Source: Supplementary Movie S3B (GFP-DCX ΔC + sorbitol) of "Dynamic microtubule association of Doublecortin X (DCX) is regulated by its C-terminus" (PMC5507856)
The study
The authors use fluorescence recovery after photobleaching (FRAP) in living cells to measure how DCX, a microtubule-associated protein, exchanges on microtubules, and test the role of its unstructured C-terminal region, drugs that alter microtubules, and hyperosmotic stress.

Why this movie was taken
It is the stressed condition for the truncated protein, to be compared with the same protein without sorbitol and with full-length DCX. A COS-1 cell expresses GFP-DCX ΔC (green; residues 1–275, lacking the C-terminus) and was exposed to 0.5 M sorbitol for 1 h before imaging. Live confocal imaging, 63x objective, 37 °C. By the protocol, ten prebleach images are taken, a small region containing microtubule structures is bleached (1 s, full laser power), then images follow every 3 s for 60 s. The file has 60 frames and no printed clock or scale bar; how frames map onto this timing, and where the bleached region lies, are not stated.

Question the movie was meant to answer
In a sorbitol-treated cell, does GFP-DCX ΔC fluorescence return to the bleached region, and if so how fast and how completely?

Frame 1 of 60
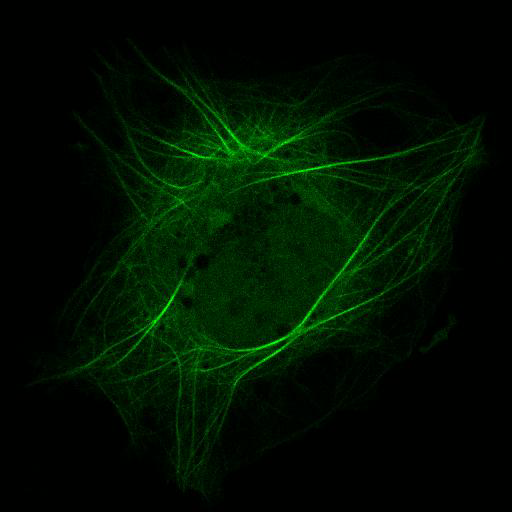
This COS-1 cell, a fibroblast-like line that should have little or no DCX of its own, carries GFP-DCX ΔC on its microtubules, so the GFP signal shows where the truncated protein is bound and how much is free. From other work, DCX binds in the groove between protofilaments, at the corner where four tubulin dimers meet. Either of its two DC domains can dock there, the N-terminal one being favoured on mature lattice, where it stabilises the microtubule (PMC7726794). ΔC keeps both domains but lacks the disordered tail, which adds slightly to cooperative binding between neighbouring DCX molecules in vitro (PMC9122500). Each molecule normally binds, lets go and rebinds, so a bleached stretch regains fluorescence as unbleached molecules replace bleached ones. An hour in 0.5 M sorbitol draws water out of the cell, which crowds the cytoplasm, activates stress kinases and may alter the lattice or the protein's exchange; FRAP tests the exchange.

At this point ΔC is still largely on microtubules: they curve around the nucleus and run into the cell's corners, the strongest signal coming from thick strands that are probably bundles, as is common when DCX is overexpressed. A weaker haze in the cytoplasm and over the nucleus suggests an unbound pool, though out-of-focus light may contribute. Small round compartments, perhaps vacuoles or lipid droplets, exclude the protein. No microtubule shows an obvious bleached gap, so this is probably a prebleach image.

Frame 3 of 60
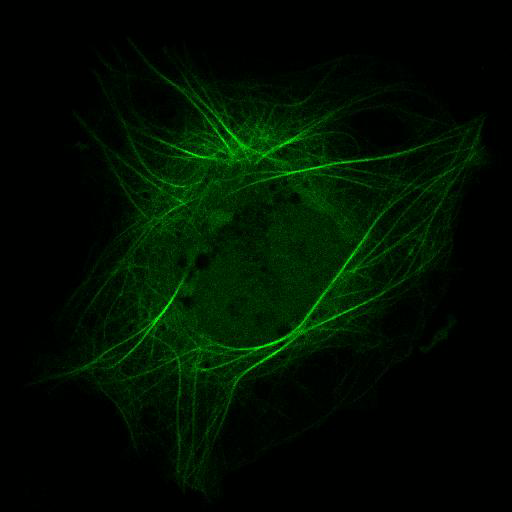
GFP-DCX ΔC keeps nearly the same distribution over this interval, with the thick strands beside and below the nucleus still the most heavily loaded. No stretch of microtubule loses signal abruptly, so these still look like prebleach images. A steady pattern does not mean the protein is held in place: binding and release could be fast yet balanced, leaving total occupancy unchanged. Only a bleach can separate the two.

The microtubules themselves are not completely still. The long bundles bend or shift only slightly, while some fine filaments above the nucleus and near the cell edge change course or visibility. The strand beside the dark round compartments also fades at its nuclear end. Motor forces or small movements of the cell probably shift them, though a slight focus change could do the same. In other cells, hyperosmotic shock slows microtubule growth and shrinkage, but no filament end can be followed well enough here to test that.

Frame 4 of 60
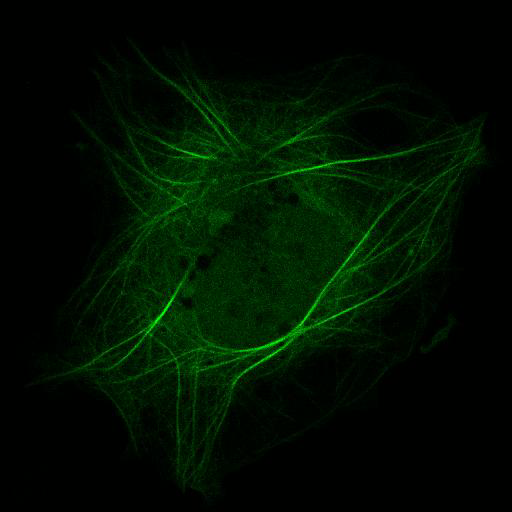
GFP-DCX ΔC has probably just been bleached where several bundles converge above the nucleus. The dense knot of signal there drops sharply in one frame, and the bundles entering it now fade at their inner ends while staying bright farther out. The long bundle passing just below and those flanking the nucleus keep most of their signal, which argues against a general focus change. Microtubule disassembly is also unlikely, because many differently oriented filaments dim together within one patch. The lattice is probably intact and still occupied by ΔC whose GFP no longer fluoresces.

Weak filament and background signal remains inside the patch. This could come from incomplete bleaching, out-of-focus protein or exchange before this image, since free protein should diffuse across such a spot within seconds. This frame gives the starting level for recovery. With only three frames before the drop, the file probably does not show all ten prebleach images.

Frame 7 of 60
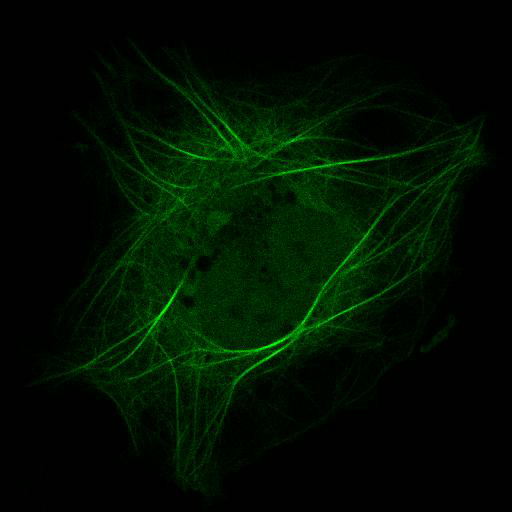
GFP-DCX ΔC is already returning to the bleached convergence above the nucleus, so at least part of it still exchanges after an hour in sorbitol. The patch fell to about 45% of its prebleach signal and has climbed back to nearly 80%, which is about 60% of what was lost; half was regained within some two frames. The bundles' faded inner ends brighten by the next frame, and over the following two the paired strands are visible into the junction, with fine filaments again crossing it. Recovery traces filaments along much the same paths, which fits unbleached ΔC arriving from the surrounding cytoplasm and binding sites on a surviving lattice as bleached molecules leave.

The refilling does not sweep inward from the edge. Along the paired strands the deepest bleached stretch brightens as early as the outer stretches, and the patch's centre regains its share as fast as its rim. This fits supply through the cytoplasm to the whole patch better than ΔC sliding in along the lattice, although sliding over short distances would not show. New microtubule growth is a less likely main cause, since several bundles recover together. If frames are 3 s apart, this took about 9 s. The junction still looks weaker than before the bleach, so completeness remains open.

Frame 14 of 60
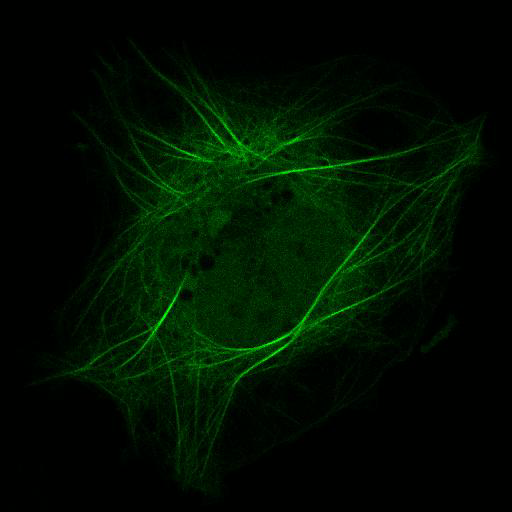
GFP-DCX ΔC keeps refilling the convergence above the nucleus, now gradually rather than in the quick early rise: the patch reaches about 95% of its prebleach signal, having regained roughly nine-tenths of what it lost. The paired strands brighten farther into the junction, and by frames 11 to 14 a dense mesh of fine filaments crosses it. The slowing fits a bleached spot approaching balance, as fewer bleached molecules remain to be replaced. Fast diffusion of free protein followed by slower turnover on the lattice could also give two phases. If frames are 3 s apart, about 30 s have passed since the bleach.

Most of the long arc beneath the nucleus keeps its signal; only its left part, where strands part and cross, weakens locally, which fits shifting filaments better than unbinding. The bundles and round compartments also move slightly. The rest of the cell has lost only about 2% since the bleach, so imaging photobleaching barely affects the reading. Much of the ΔC at the junction appears exchangeable despite sorbitol, but the images alone cannot show whether a small fraction stays bound.

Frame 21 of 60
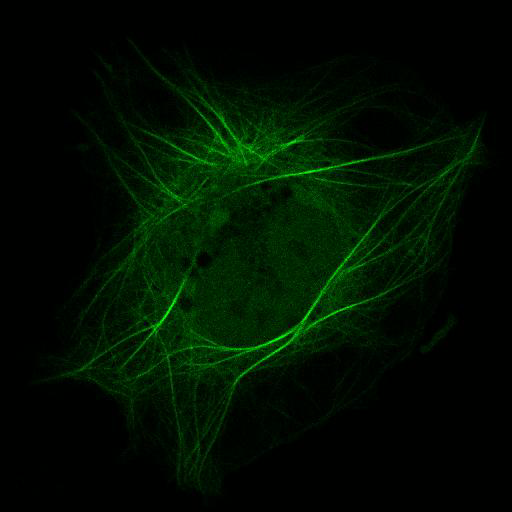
GFP-DCX ΔC in the bleached convergence now seems close to balance with its surroundings. The bundles stay continuous into the junction and fine filaments fan across it; the patch gains only the last few percent beyond frame 14 and, measured against the unbleached cell, reaches its prebleach level between about frames 17 and 21. This fits a largely exchangeable pool despite sorbitol, with most bleached molecules already replaced on a surviving lattice.

The last few percent should not be read too finely as binding, because unbleached filaments sharpen too and strands shift in and out of the patch. The bundle above the nucleus can be traced farther left, and the strand beside the round compartments reappears past them at its nuclear end, so its earlier fading was probably not disassembly. Small shifts of bundles into the focal plane explain this more easily than coordinated growth, although single microtubules could be lengthening.

At 3 s per frame, about 51 s have passed since the bleach, but with no printed clock absolute rates remain uncertain. A small stably bound fraction is still possible.

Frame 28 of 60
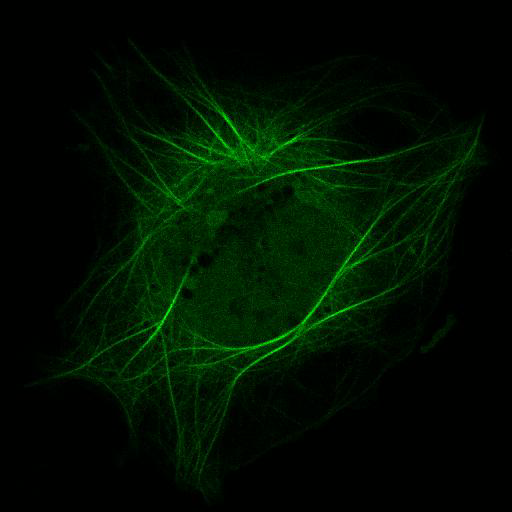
GFP-DCX ΔC at the bleached convergence now appears to be near steady state: unbleached molecules keep binding and leaving, but with little net gain. The paired strands and the bundle from the right stay continuous into the junction, with fine filaments fanning around it. The paired strands look stronger at their inner ends, but strands there also shift and sharpen, so this is weak evidence for further binding. A small slow or stably bound fraction remains possible.

The surrounding structures keep moving slowly. The bundle above the nucleus is traced leftward through frame 26, then loses that nuclear-side extension, while more round compartments become distinct along the nuclear edge. Together these suggest a shift in cell height or focus rather than disassembly or new vacuoles. Near the lower left corner, filaments slide into a smoother curve along the already inward-curved margin. The margin itself hardly moves, so this is rearrangement of microtubules behind the edge, with no clear retraction.

At 3 s per frame, 72 s would have passed since the bleach, already beyond the stated 60 s, so that interval or the stated duration does not apply to this file.

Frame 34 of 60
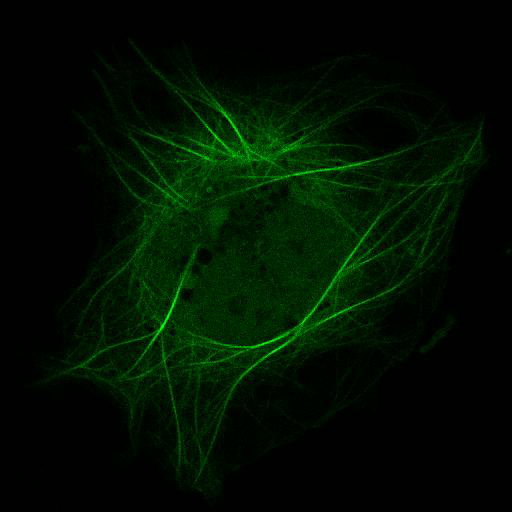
GFP-DCX ΔC shows no further net recovery at the bleached convergence. The mesh of fine filaments and the inner ends of the paired strands stay visible there, consistent with binding and release in balance. The bundle entering from the right fades at its inner end, but it also weakens farther out, beyond the bleached patch. Bundle movement or focus is therefore more likely than renewed loss of ΔC. A small slowly exchanging fraction still cannot be excluded.

The network itself keeps rearranging. The bundle above the nucleus straightens slightly, and its nuclear-side end reappears toward the left over several frames. Having appeared, faded and returned along the same path, it is probably tilting through the focal plane, although some sliding or growth is possible. Filaments left of the convergence also change their spacing and crossings, perhaps under motor or cortical forces. Sorbitol has thus not frozen the network, while ΔC still marks largely continuous bundles. The inward-curved margin at the lower left persists without obvious further retraction.

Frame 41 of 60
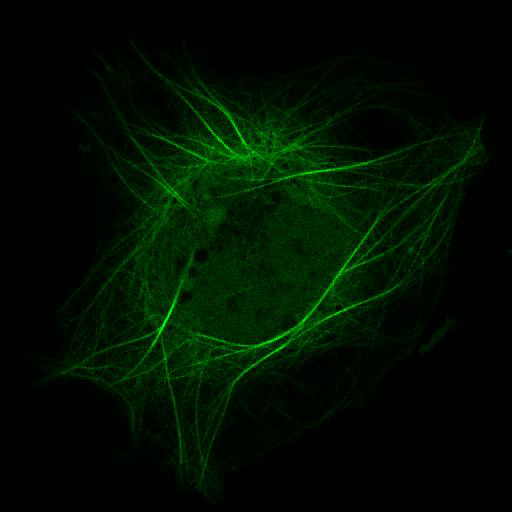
GFP-DCX ΔC stays near steady state at the bleached convergence: its signal neither climbs further nor falls relative to the surrounding bundles. Bundles and fine filaments still run continuously into the junction, as expected if binding and release are balanced after most of the exchangeable pool has mixed. The plateau alone cannot say whether the unrecovered remainder, if any, is tightly bound protein or signal lost to imaging.

Most change is now in the unbleached network. Left of the convergence, strands that crossed loosely draw into a tighter, brighter pair reaching toward the nucleus. Because they move closer while brightening, gathering or sliding by motors, perhaps helped by DCX-mediated bundling, is more likely than extra ΔC binding alone. Fine filaments along the nucleus's left flank also become clearer, while the strand beside the round compartments fades at its nuclear end. Such opposite changes in neighbouring filaments suggest tilting or shifting through the focal plane, without requiring growth or disassembly.

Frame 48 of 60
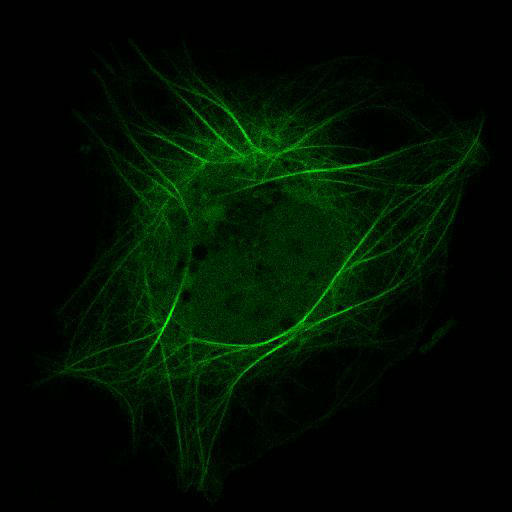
The clearest change is in the unbleached network, where the microtubule pair left of the convergence bends around the nucleus's left flank. Its inner end first points toward the nucleus, then the two strands merge more closely and the end turns downward over successive frames. By frame 48 a thin GFP-DCX ΔC-marked path joins it to the strand beside the round compartments. This stepwise bending suggests that motors or cortical forces are moving the bundle. The joining path may be an existing stretch coming into focus, which would mean that the two strands were one long bundle all along, though sliding or growth to close the gap cannot be excluded. Fine filaments also become clearer at the nucleus's lower left.

At the bleached convergence, ΔC shows no further net gain. The junction's core looks slightly weaker as strands there separate and shift, so this is not good evidence for unbinding. The plateau still fits balanced exchange despite sorbitol, with a small slow fraction unresolved.

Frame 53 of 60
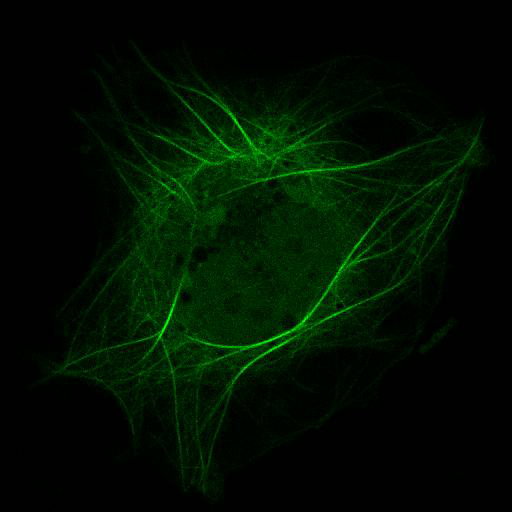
GFP-DCX ΔC remains near steady state at the bleached convergence: fine filaments and the main bundles still meet there, with no sustained gain or loss beyond the changes caused by strands crossing differently. Balanced binding and release still explains this best, and a small slow fraction remains unresolved.

The microtubules themselves keep bending. The bundle rounding the nucleus's left flank bows into a smoother hook through frames 50 to 52, then partly straightens. The thin path linking it to the strand beside the round compartments is clear at frames 49 to 50, almost gone at 51 to 52 and faintly back at 53. Because it fades and returns along the same course, a continuous bundle dipping in and out of focus fits best, although two separate ends sliding past each other are possible. Its fading is weak evidence for disassembly, because the thick part of the lower strand stays bright and in place. Below the nucleus, the long arc's left end loses its sharp corner and curves upward, probably as crossing filaments shift away. Motor and cortical forces apparently still act on ΔC-decorated microtubules under sorbitol.

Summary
GFP-DCX ΔC decorates the microtubules of this sorbitol-stressed COS-1 cell, with the strongest signal on thick, probably bundled strands around the nucleus. Through frame 3 this pattern holds nearly steady. At frame 4 ΔC falls to about 45% of its prebleach signal where bundles converge above the nucleus, while the rest of the cell keeps its signal: the bleach. The lattice apparently survives, because signal returns along much the same paths: to nearly 80% by frame 7, about 95% by frame 14, and prebleach level between about frames 17 and 21. Unbleached molecules, from the cytoplasm and neighbouring sites, probably replace bleached ones as these leave. Counted at 3 s per frame, frames 7, 14 and 21 fall about 9, 30 and 51 s after the bleach. But the file holds only 53 different images (frames 53 to 60 are one repeated image), so 50 follow the bleach. They would span about 150 s at 3 s each; if they cover 60 s, the step is about 1.2 s and those points fall at roughly 4, 12 and 20 s. From frame 21 to 53 ΔC shows no sustained net gain, while bundles continue to bend, gather and shift. The network is therefore not frozen after an hour in sorbitol.

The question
Largely answered in frames, not in seconds. GFP-DCX ΔC does return to the bleached region: half of the lost signal is regained in about 2 to 3 frames, and after correction for the small imaging loss (about 4% over the movie) the patch settles within a few percent of its prebleach level, so at least about 95% of the loss is regained. In time, the half-recovery is some 2 to 9 s, given the uncertain interval. Moving strands change the patch by about 5%, and the measure mixes bound and free protein, so a small slow or bound fraction could still be hidden. The companion movies, one cell each, give a first comparison: ΔC without sorbitol also recovers most of its loss, whereas full-length DCX in sorbitol regains only about 70%. That hints that the tail matters for retention under stress, but expression, free pool and bleach depth differ between cells, so several cells per condition are needed.

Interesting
First, the bundle left of the convergence gathers, then curls around the nucleus's flank (frames 41 to 53). Motor or cortical forces may still act on ΔC-coated microtubules under hyperosmotic stress. I am fairly sure of the bending, but not of its cause. Inhibiting dynein, kinesin-1 or myosin II while imaging z-stacks with labelled tubulin would test it.

Second, ΔC turns over while its track probably does not. In the companion movie of GFP-tubulin with untagged-for-GFP (myc) DCX ΔC in sorbitol, a bleached gap in a thick bundle regains only to about 20% of its signal in 50 images. If this cell's bundles behave alike, the recovery here reports exchange of ΔC and not new tubulin. Recovery also starts together along the bleached bundles, with no front moving inward, so long-distance sliding is unlikely to be the main supply. Confidence is moderate, since the cells differ; imaging tubulin and ΔC in two labels in one bundle, with single-molecule tracking, would settle it.

Third, round compartments that exclude ΔC cluster along the nuclear edge. They may be vacuoles or lipid droplets. They are present at frame 1, and the ΔC cell imaged without sorbitol also has many dark compartments beside its nucleus, so they need not be a stress response. Their presence is clear, their identity unknown. Dextran uptake, LysoTracker or a lipid dye, before and after sorbitol, would distinguish these.

